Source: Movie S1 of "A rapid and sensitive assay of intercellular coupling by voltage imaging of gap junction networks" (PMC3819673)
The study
The authors combine single-cell patch clamp with large-scale optical recording of a voltage-sensitive dye to test electrical coupling through gap junctions, mainly between non-sensory cells in organotypic cultures of the postnatal mouse cochlea.

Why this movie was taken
It shows the raw signal before the authors' phase-sensitive analysis. A wild type culture from a postnatal day 5 mouse is loaded with Vf2.1.Cl, a membrane dye whose fluorescence rises when the cell depolarises. A patch pipette entering from the left holds one cell in whole-cell mode and delivers a sinusoidal voltage command at 0.5 Hz (2 s per cycle; 35 mV amplitude in the text). Single panel, wide-field microscope, false colour over a grey-type image of the tissue; the colour scale is not given, and warm colours presumably mean higher signal. About 10 frames per second; printed clock 0.0 to 25.7 s. Stimulus onset is not stated. Scale bar 50 µm.

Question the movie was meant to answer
When one cell is driven with a sinusoidal voltage, does dye fluorescence change in the culture, where, and with what time course?

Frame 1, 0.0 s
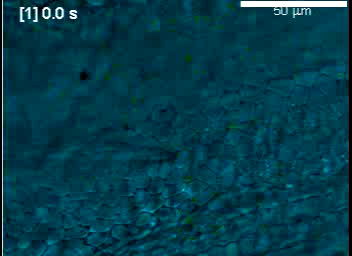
The tissue is a postnatal day 5 mouse cochlear culture, a sheet of epithelium in which non-sensory cells surround and support the hair cells. Closely packed polygonal outlines are visible in places, but I can't assign cell types from this frame. In other work, non-sensory cells at this age are joined by gap junctions made mostly of connexin 26 and connexin 30, which pass ions and small messengers such as IP3 between cytoplasms. Hair cells lack these junctions. Coupled cells therefore share current: a voltage imposed on one should spread to its neighbours, shrinking with distance as charge crosses junctions and leaks out through membranes.

The experiment tests this by clamping one cell, probably where the tapering pipette shadow ends near the middle of the field, and swinging its voltage every 2 s. Vf2.1.Cl sits in the plasma membrane and brightens on depolarisation because the changed field weakens electron transfer that quenches its fluorophore.

For now the sheet looks electrically quiet: the dye signal is low and nearly even, and no cell or cluster stands out around the pipette tip. This could be rest before the command or an unfavourable phase of the cycle; a single frame cannot distinguish them, nor show coupling.

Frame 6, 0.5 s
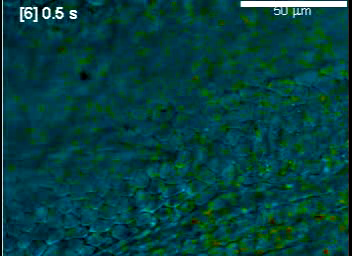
The dye signal has risen across much of the sheet, but not in the pattern expected if the clamped cell were driving it. After little change for the first 0.2 s, Vf2.1.Cl fluorescence steps up by 0.3 s, most strongly in the tissue beyond the band of polygonal cells, away from the pipette's approach. Weaker patches then appear over the rest of the field, while the cells around the presumed pipette tip stay comparatively dim.

Current entering through one cell should depolarise that cell most and its coupled neighbours progressively less. Here the gradient is off-centre, and the brightest specks shift between frames without filling cell outlines. A shared depolarisation of the sheet is possible, but a change in illumination, slight tissue movement or noise near the display threshold would explain this as well. Half a second is only a quarter of a stimulus cycle, so a voltage response needs a rise around the pipette that returns every 2 s.

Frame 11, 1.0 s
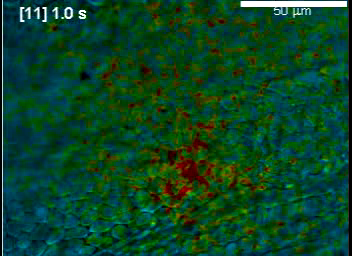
The sheet now shows the pattern expected of a driven, coupled network: cells near the presumed pipette tip are probably depolarising together as the command swings positive. Vf2.1.Cl fluorescence rises there from a few specks at 0.6-0.7 s to a nearly continuous core at 1.0 s, about 30 µm across and several cell diameters wide, with a weaker, patchy fringe. This revises the off-centre gradient at 0.5 s, which was probably background or noise.

The apparent outward growth need not be a travelling wave. Charge crosses gap junctions and settles on membranes in milliseconds to tens of milliseconds in other coupled epithelia, whereas this rise takes about 0.4 s, a plausible part of a 2 s sine. More likely, cells rise nearly in step and the more weakly driven ones cross the display threshold later.

Fluorescence also rises faintly and unevenly far away, while many polygonal cells at one edge stay dim. Scattered light or pipette movement could contribute, so the response must still fall and return with the cycle.

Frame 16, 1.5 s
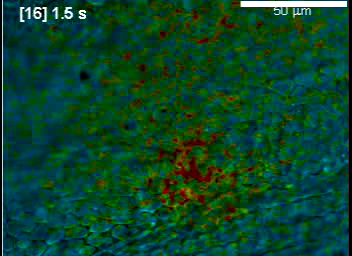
The cells around the presumed pipette tip have probably passed the peak of their depolarisation and are now repolarising as the command turns back. Vf2.1.Cl signal there strengthens to a broad maximum at about 1.2-1.3 s, when core and patchy fringe together span roughly 45 µm, then breaks up by 1.5 s to about its extent at 1.0 s. This roughly symmetrical rise and fall fits the crest of a 2 s sine, and argues against steady dye drift or a lasting depolarisation from a leaky seal.

The fringe fills in and thins together with the core, without an outward-moving ring. That supports near-simultaneous charging of coupled neighbours, although 0.1 s sampling could miss short delays. Distant specks also become denser and then sparser, which could be weak coupled voltage, scattered light or a shared background change. The polygonal cells stay mostly dim, but this alone doesn't show that they are uncoupled.

If the command drives this signal, it should reach its minimum near 2.2-2.3 s and peak again near 3.2-3.3 s.

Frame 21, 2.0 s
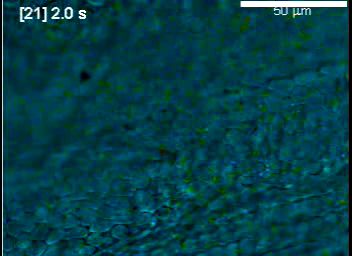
The cells around the presumed pipette tip continue repolarising, and their coupled neighbours probably follow as the command swings negative. Vf2.1.Cl signal drops most steeply between 1.6 and 1.8 s, close to the midpoint of the expected fall, and by 2.0 s the core has sunk into a nearly even, low sheet.

The loss mirrors the rise: distant patches thin first, while the last scattered signal lingers near the core until about 1.9 s. Coupled cells moving nearly in step, but with smaller swings farther from the source, would cross the display threshold in this order without any inward-moving wave. The distant dimming could still include a shared optical change.

One small spot beside the core persists at 2.0 s; it may be a pipette-edge effect rather than a depolarised cell. The low end of the display may hide further hyperpolarisation, so the predicted trough can't yet be placed. A second rise in the same cells remains the decisive test.

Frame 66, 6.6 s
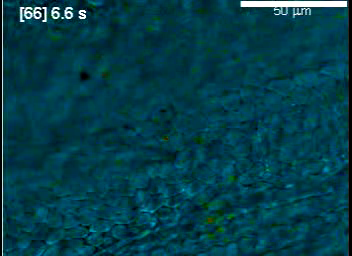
The driven network has depolarised and recovered twice more, which passes the test set earlier. In the cells around the presumed pipette tip, Vf2.1.Cl signal crests at about 3.2-3.3 s, as predicted, and again near 5.3 s, and is almost gone by 5.9 s. Crests 2 s apart tie the signal to the command rather than to dye drift or spontaneous activity. All three crests so far are about equally strong and the core returns in much the same place, so local coupling probably persists. The sheet is quiet from 6.1 to 6.6 s, with no lasting depolarisation.

A second kind of change is mixed in. At 2.4 and 4.5 s the whole field brightens in a single 0.1 s frame, as at 0.3 s, strongest away from the core; at 4.5 s it includes a patch about 28 µm from the core's centre, toward and beyond the polygonal cells. Spacing of 2.1 s, slightly longer than the response period, and off-centre onset make this probably a shared optical change, so the patch doesn't locate the clamped cell. From 4.7 s onward distant tissue rises smoothly with the core, while the polygonal cells stay mostly dim.

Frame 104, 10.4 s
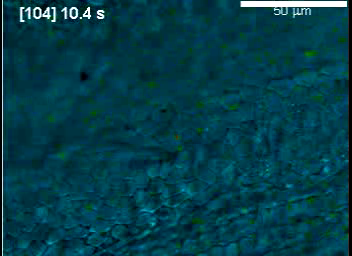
The clamped cell and its presumed coupled neighbours are still being driven, with no clear sign of uncoupling after several cycles. Around the pipette tip, Vf2.1.Cl signal crests near 7.3 s and again near 9.4 s, is quiet between them at 8.4-8.7 s and has almost gone by 10.1 s. These are the fourth and fifth crests of the 2 s command. The signal is visible for about half a cycle, so the display probably hides much of the hyperpolarising half.

Each rise now begins with the same one-frame, field-wide brightening, at 6.7 and 8.8 s, so the scattered first signal can't show which cells charge first. Afterwards the core fills in and distant tissue rises with it with no resolvable delay, as expected if coupled membranes charge much faster than the command changes.

Many nearer polygonal cells stay dimmer than tissue farther away on the opposite side. Distance alone therefore doesn't explain the pattern: unequal coupling or dye loading could. A small spot near the tip outlasts both crests and drifts about 5 µm while the cells are quiet, so it is probably debris rather than a depolarised cell.

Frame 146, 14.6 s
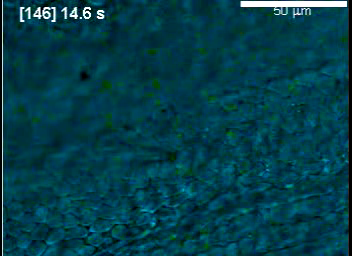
The clamped cell and its presumed neighbours still follow the command through two more cycles, and the coupling shows no visible rundown. Around the tip, Vf2.1.Cl signal crests near 11.3 s and again near 13.3-13.4 s, where the core is about as strong as at the first crest. It is near baseline at 12.6 s and mostly gone by 13.9 s, and the sheet is quiet again at 14.1-14.6 s, so no lasting depolarisation has accumulated. In other work, acidification or raised calcium can close gap junctions; neither seems to have stopped transmission here, though display saturation could hide a modest loss.

At 12.8-12.9 s the first signal lies both in the core and 10-15 µm toward the polygonal cells. Those cells belong to the region that responds at each crest; stronger coupling or heavier dye loading could bring them over threshold early.

Distant tissue on the opposite side jumps within one frame at 13.0 s, another of the field-wide steps that recur every 2.1 s, as at 10.9 s. Only its onset is suspect: it stays bright through the crest and fades with the core, while many polygonal cells stay weaker.

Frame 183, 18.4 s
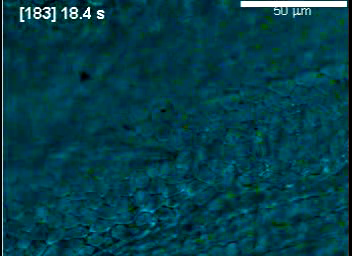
The clamped cell and its presumed coupled neighbours complete their eighth and ninth depolarisations, so the pathway still carries current. Around the pipette tip, Vf2.1.Cl signal crests near 15.3 s and again near 17.4 s; between them it is quiet at 16.4-16.6 s and patchy by 16.9 s, and it is gone by 18.2 s. The sheet is at low signal in both the 14.6 and 18.4 s frames, so no lasting depolarisation has built up.

At 16.9-17.2 s, before any field-wide brightening, the earliest strong signal again runs from the tip toward the polygonal cells. Its recurrence makes noise less likely: the clamped cell, its best-coupled neighbours or the most heavily dyed cells probably lie there.

Tissue tens of micrometres away on the opposite side brightens abruptly at 15.2 and 17.3 s, in the one-frame steps that recur about every 2.1 s, then stays bright beyond a weaker intervening zone and falls with the core. The jump is probably optical, but the sustained part follows the command. Spread through a uniform network should only weaken with distance, so coupling or dye loading is probably uneven, and this movie can't set the network's extent.

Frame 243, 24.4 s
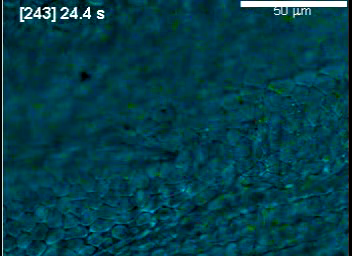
The clamped cell and its presumed coupled neighbours still follow the command through the tenth to twelfth cycles, but the response is now weaker. Around the pipette tip, Vf2.1.Cl signal crests near 19.4, 21.5 and 23.5 s, is near baseline at 22.4-22.6 s and almost gone by 24.2 s, without lasting depolarisation. On the display's scale the crest at 23.5 s is roughly a fifth lower than the first.

Distant signal has declined by a similar fraction. Closing junctions should confine current near the clamped cell, leaving the core strong while its surroundings fade; a shared decline suggests dye bleaching or a poorer clamp instead, or a display effect.

The distant tissue brightens suddenly at 19.4, 21.5 and 23.5 s, in one frame, when the core has already been strong for some tenths of a second. These are the field-wide steps that recur about every 2.1 s; because the response repeats slightly faster, they have slipped from its troughs to its crests. This is too abrupt and late for passive junctional spread, and is probably a shared optical change. The core that builds before each step is the better evidence for a local response, though the clamped cell can't be separated from its neighbours.

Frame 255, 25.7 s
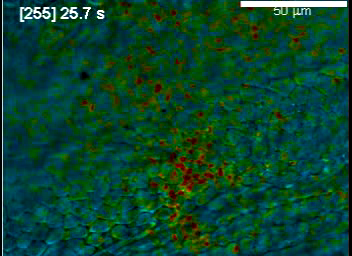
The clamped cell and its presumed coupled neighbours depolarise for a thirteenth time, 2 s after the last crest. Around the pipette tip, Vf2.1.Cl signal is faint at 24.8 s, patchy at 25.1 s on the tip's polygonal-cell side, and strong by 25.3-25.4 s. This build-up comes before any field-wide change, so it is the part most safely read as the driven response. It is again weaker than in the early cycles.

At 25.6 s the whole field brightens in one frame, about 2.1 s after the previous step. The core becomes broader but more broken up, distant tissue on the opposite side brightens, and new signal reaches roughly 25-30 µm beyond the core toward the polygonal cells. Arriving together with the step, these are probably a shared optical change rather than current newly reaching more cells. The movie ends before the signal falls.

Overall, the core shows a driven local voltage response, probably including coupled neighbours. Proving the coupling would need phase-locked analysis and a gap junction blocker or connexin-deficient tissue.

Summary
Non-sensory cells of the neonatal cochlea share ions and small messengers through gap junctions, while hair cells stay outside this network (PMC4452565). Current injected into one cell should therefore shift its neighbours' voltage too, less with distance. Here one cell is clamped to a 0.5 Hz sine, and Vf2.1.Cl brightens as membranes depolarise. Tissue around the presumed pipette tip responds in all thirteen cycles, about 2.02 s apart on the printed clock, from 1.2 s to 25.6 s. Between crests the sheet returns to low signal (6.6, 18.4 s), so no lasting depolarisation accumulates. The core and its fringe span a few tens of micrometres, several cell diameters. Tissue up to 100 µm away follows with no measurable lag (fitted phases agree within about 0.02 s), as expected if coupled membranes charge much faster than the command changes. Crests weaken by roughly a fifth by the end, in the core and far away alike.

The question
The movie answers this partly. Fluorescence does change: it is low at 0.0, 6.6 and 18.4 s, and raised around the tip at 1.5 and 25.7 s. The time course is clear, with one rise per cycle, each visible for about half a cycle. A second rhythm contaminates it: every 2.1 s the whole field brightens in a single frame. These steps slip from the troughs (0.3, 4.5 s) to the crests (23.5, 25.6 s), so they aren't the command and are probably optical; they explain the off-centre signal at 0.5 s and the late distant brightening at 25.7 s. The driven response is strongest in the core. Distant tissue also follows the command, rising smoothly with the core in early cycles when the steps fall in the troughs. Spread beyond one cell is likely, but cell boundaries are unresolved and this movie has no uncoupled control. The tissue image beneath the signal never moves, so movement can't be judged. Without the command trace or a colour scale, phase relative to the command and millivolts can't be read.

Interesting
1. Many polygonal cells respond only about half as strongly as equally distant tissue on the opposite side (about 65 µm; 1.5 s). In the same study's CO2 movie, processed signal is also nearly absent from the polygonal cells. There, signal on the opposite side almost vanishes during CO2 while the core strengthens. Scattered light should have grown with the core, so the distant signal probably depends on open junctions, which CO2 is expected to close. The asymmetry is clear; whether it reflects coupling or dye loading is not. Clamping a polygonal cell, calibrating dye with uniform depolarisation and staining connexins 26 and 30 would distinguish these.

2. A compact spot near the tip stays visible when the cells are quiet. It drifts about 50 µm from 6.2 to 24.9 s, slowly at first and then at several micrometres per second. The strong patch at about 10.7-16 s near the core is this spot passing. No cell moves like this; drifting debris or a detached membrane bleb is likely, with high confidence that it isn't a neighbour's voltage. Simultaneous transmitted-light imaging would identify it.

3. Crests weaken together in the core and at a distance, with their ratio nearly unchanged. Closing junctions should spare or strengthen the core, as in the CO2 movie, so dye bleaching or a poorer clamp is more likely. My confidence is moderate, because the display scale is unknown. Repeating at lower light while monitoring access resistance would separate these.

